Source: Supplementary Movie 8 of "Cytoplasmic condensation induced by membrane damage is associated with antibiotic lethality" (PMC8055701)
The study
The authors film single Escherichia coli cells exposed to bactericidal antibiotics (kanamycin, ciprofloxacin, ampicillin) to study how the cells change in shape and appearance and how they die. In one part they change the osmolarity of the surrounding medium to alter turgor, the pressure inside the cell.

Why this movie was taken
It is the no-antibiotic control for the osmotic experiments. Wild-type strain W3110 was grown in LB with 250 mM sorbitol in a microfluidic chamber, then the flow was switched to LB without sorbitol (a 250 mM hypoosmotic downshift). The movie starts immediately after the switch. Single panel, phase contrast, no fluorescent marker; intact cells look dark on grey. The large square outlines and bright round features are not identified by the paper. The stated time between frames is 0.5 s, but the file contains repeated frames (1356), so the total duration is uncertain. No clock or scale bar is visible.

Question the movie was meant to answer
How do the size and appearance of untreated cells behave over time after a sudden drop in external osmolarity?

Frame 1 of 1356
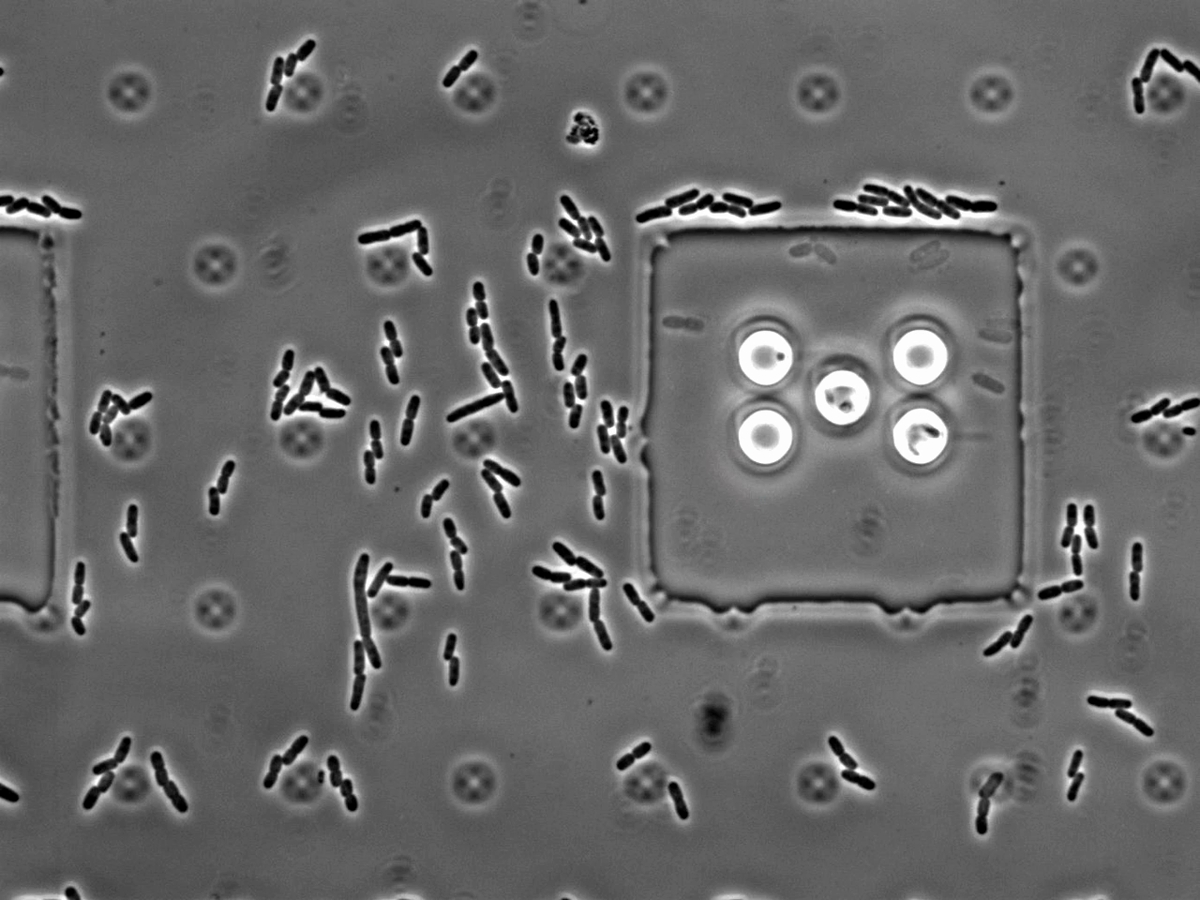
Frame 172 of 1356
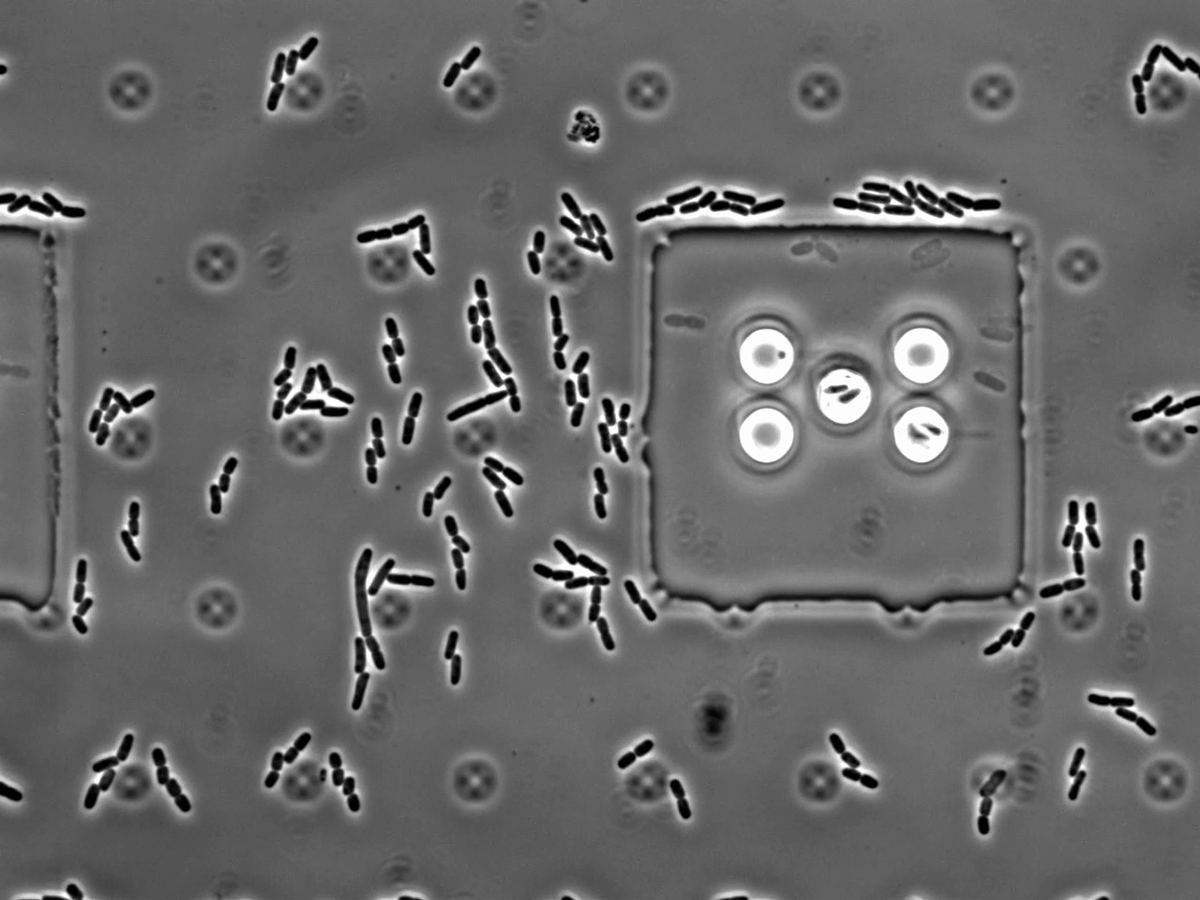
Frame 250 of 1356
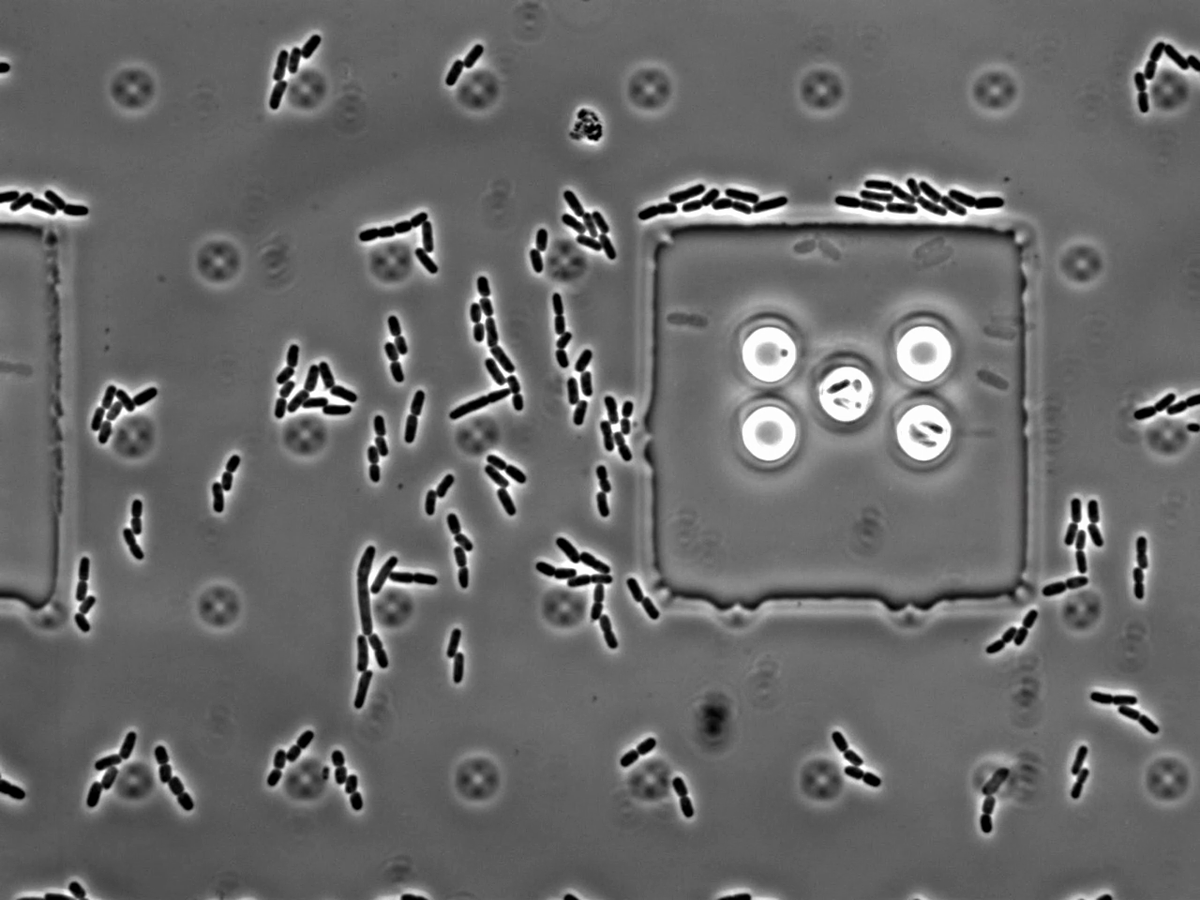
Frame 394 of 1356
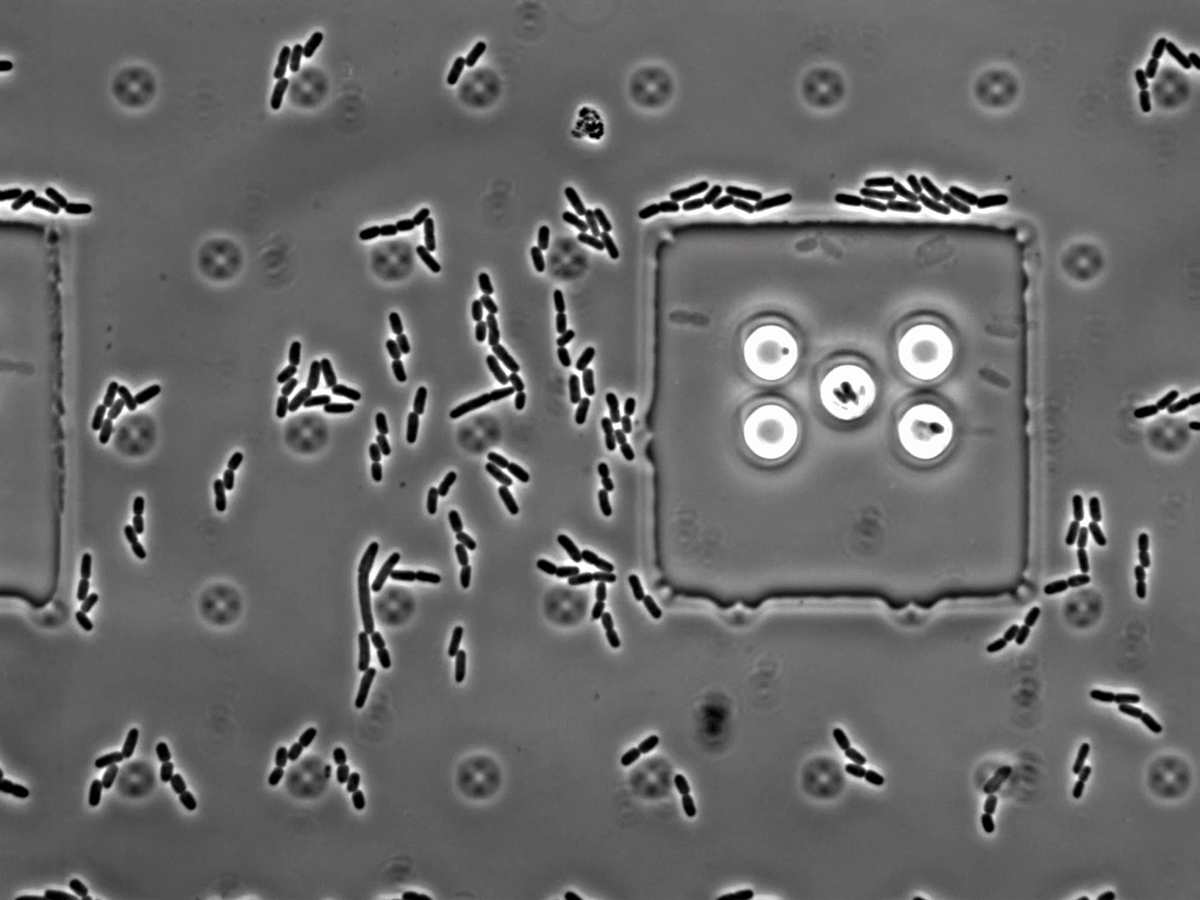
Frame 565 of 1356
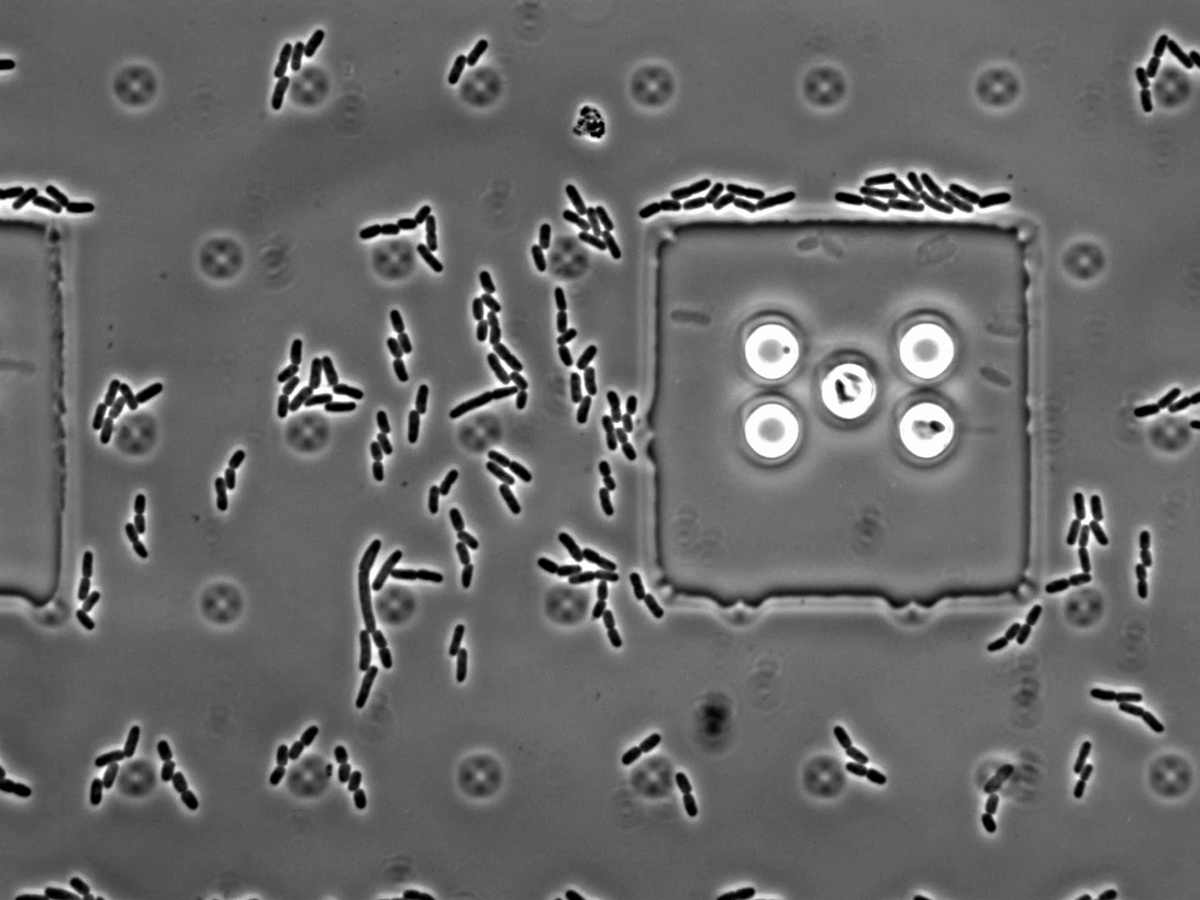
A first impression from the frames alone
A second, synchronous lengthening step begins about two minutes after the first swelling. Earlier measurements show cells elongating slowly after about frame 49, then together gaining about 2% between about frames 260 and 310 while paling slightly. They then settle to a steady pace. Known: cells take up water within seconds of a downshift and can slowly rebuild solutes, and the caption says volume recovers around frame 300. The abrupt, shared onset is what needs explaining, because gradual solute uptake in cells at different cycle stages should give a spread of onsets. Inference: cells may cross a common threshold, such as channel closure or transport restarting, or the chamber may receive a second change in medium or pressure. A small focus change could contribute, since the step is near the resolution limit.

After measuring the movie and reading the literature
Bacteria lengthen together in a delayed second step
In the untreated control, 84 of 89 measured E. coli cells gain extra length (median 2%) around frames 250-310 and then lengthen about twice as fast as before, but chamber optics change at the same time and the movie cannot tell cellular recovery from a late change in the medium.

First, what could not be tested: the file records neither osmolarity nor flow nor real time, and there is one untreated movie. The cause of the step is therefore open.

When sorbitol is washed out, E. coli should take up water, stretch, and then relax. Movie 8 is the untreated example. Its cells do something less simple. Length rises 1.9% over frames 1-34; then length and width fall by 0.6% and 0.9% while the cells darken. Cells then lengthen slowly, at 0.0125% per frame. Around frames 250-310 most speed up, peaking near frame 283, and afterwards hold 0.028% per frame, an ordinary 21-min doubling at 0.5 s per file frame. The excess is positive in 84 of 89 cells, with a median of 2%, and in 52 of 59 centre-to-centre distances. Half-rise times fall mostly at frames 277-295. Width hardly changes (+0.24%) and cells pale by 2.9%.

The lengthening is not a thresholding or focus effect. Seven of seven posts keep their size within 0.31%, and none of 116 drug-killed cells in Movies 9 and 10 exceeds 1%. Real defocus changed length by 0.6%. The reader's observation stands; 'abrupt' and 'synchronous' should be softened to shared, over about 30 s.

Evidence against a purely cellular event must be stated plainly. All seven posts gain 1.2-2.0% contrast during the step, and grey rods under the square pale by about 3% without lengthening. The Methods say the chamber takes about 5 min to fill, so at 125-155 s conditions may still be changing. I put a second medium or pressure change at 45% and cellular recovery at 35%. That cells meet the later growth line is true by construction and supports neither.

The clock is also doubtful. Near the refocus at frame 1273 lengthening rises fourfold in the median, faster in 66 of 69 cells, to an implausible 5-min doubling. Within the step, however, contrast and width change per unit length differently from later growth, which speaks against frames merely being spaced more widely.

The paper reports transient enlargement under 5% and recovery 'around frame 300'. Figs 1 and 7 and the searched supplements show no trace of this movie. Cells at that frame are lengthening, so the caption deserves care. Uneven growth after osmotic shock is known; only the timing and shared onset may be new, and two key papers could not be opened.

Decisive test: repeat the untreated downshift with a dye and time stamps, in wild type and channel-deletion cells.

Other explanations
1. Cellular recovery (about 35%): swelling, solute loss through mechanosensitive channels, low turgor, then refilling and growth restart. For: swell (+1.9% over frames 1-34), dip, slow lengthening, step, normal growth; step in 84 of 89 live cells and in 0 of 116 drug-killed cells at the 1% level. Against: 7 of 7 posts change too; no pre-shock baseline. The deficit of -1.6% at frame 241 is relative to a line fitted after the step, so 'return to the line' by frame 313 is true by construction and is not evidence. 
2. Uneven frame spacing (about 12%). For: the fourfold rate at the file's end (66 of 69 cells) and fast frames 1-31; step size correlates with each cell's later growth (rho 0.31). Against: the step has a different make-up from later growth: contrast lost per % length -0.77 (CI -0.89 to -0.66) against -0.36 (-0.45 to -0.28), width per % length +0.07 (0.01 to 0.12) against -0.18 (-0.27 to -0.10); a gradual onset. Stage drift does not help: it slows relative to before but is up to 2-3 times the rate just after. 
3. Focus or registration artefact (about 5%). Against: centre distances, two references, posts, real defocus. A small focus change may add to the paling. 
4. Temperature or other (about 3%): not testable.

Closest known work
Nearest opened: PMC12266720 (passages), theory that also cites Rojas 2014 and 2017: growth after a hypoosmotic shock is non-monotonic, with an overshoot of growth rate. Same: delayed speed-up after a downshift. Differs: modelled peak ~25 min after 500 mM; no two-step length trace of E. coli at ~2 min in the passages read. PMC8055701 (opened): same movie; transient enlargement and recovery near frame 300, no second step. PMC8418109 (passages): E. coli hyperosmotic shock, opposite direction. PMC3325977 and PMC6222198 (search openings only): multiphase volume after hyperosmotic shock; MscL and survival after downshock. Buda 2016 (believed to be ref. 41) and Rojas 2014 were not readable at the ids tried from memory; from memory Buda reports fast swelling then minute-scale recovery with over-shrinkage, a lead and not a test. Left as possibly new: only the timing and shared onset of the second step.

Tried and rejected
Whole-field dark area: step visible but depends on contrast. Affine run with reference frame 280: reference inside the step; repeated with 151 and 451. One affine run returned nothing. Trapped swimmers in the bright discs as a clock: inconclusive. Stage drift as a clock: too variable to decide. Step size against cell growth rate: not decisive, because measurement sensitivity also correlates them. Median width quantised at 0.1 px: replaced by trimmed mean. Transverse strain of chains (+2%): not used as width, since chains kink. Grey rods as focus control: they pale with the cells and are unidentified, so they count against a simple reading. Return to the back-extrapolated growth line: withdrawn as circular.

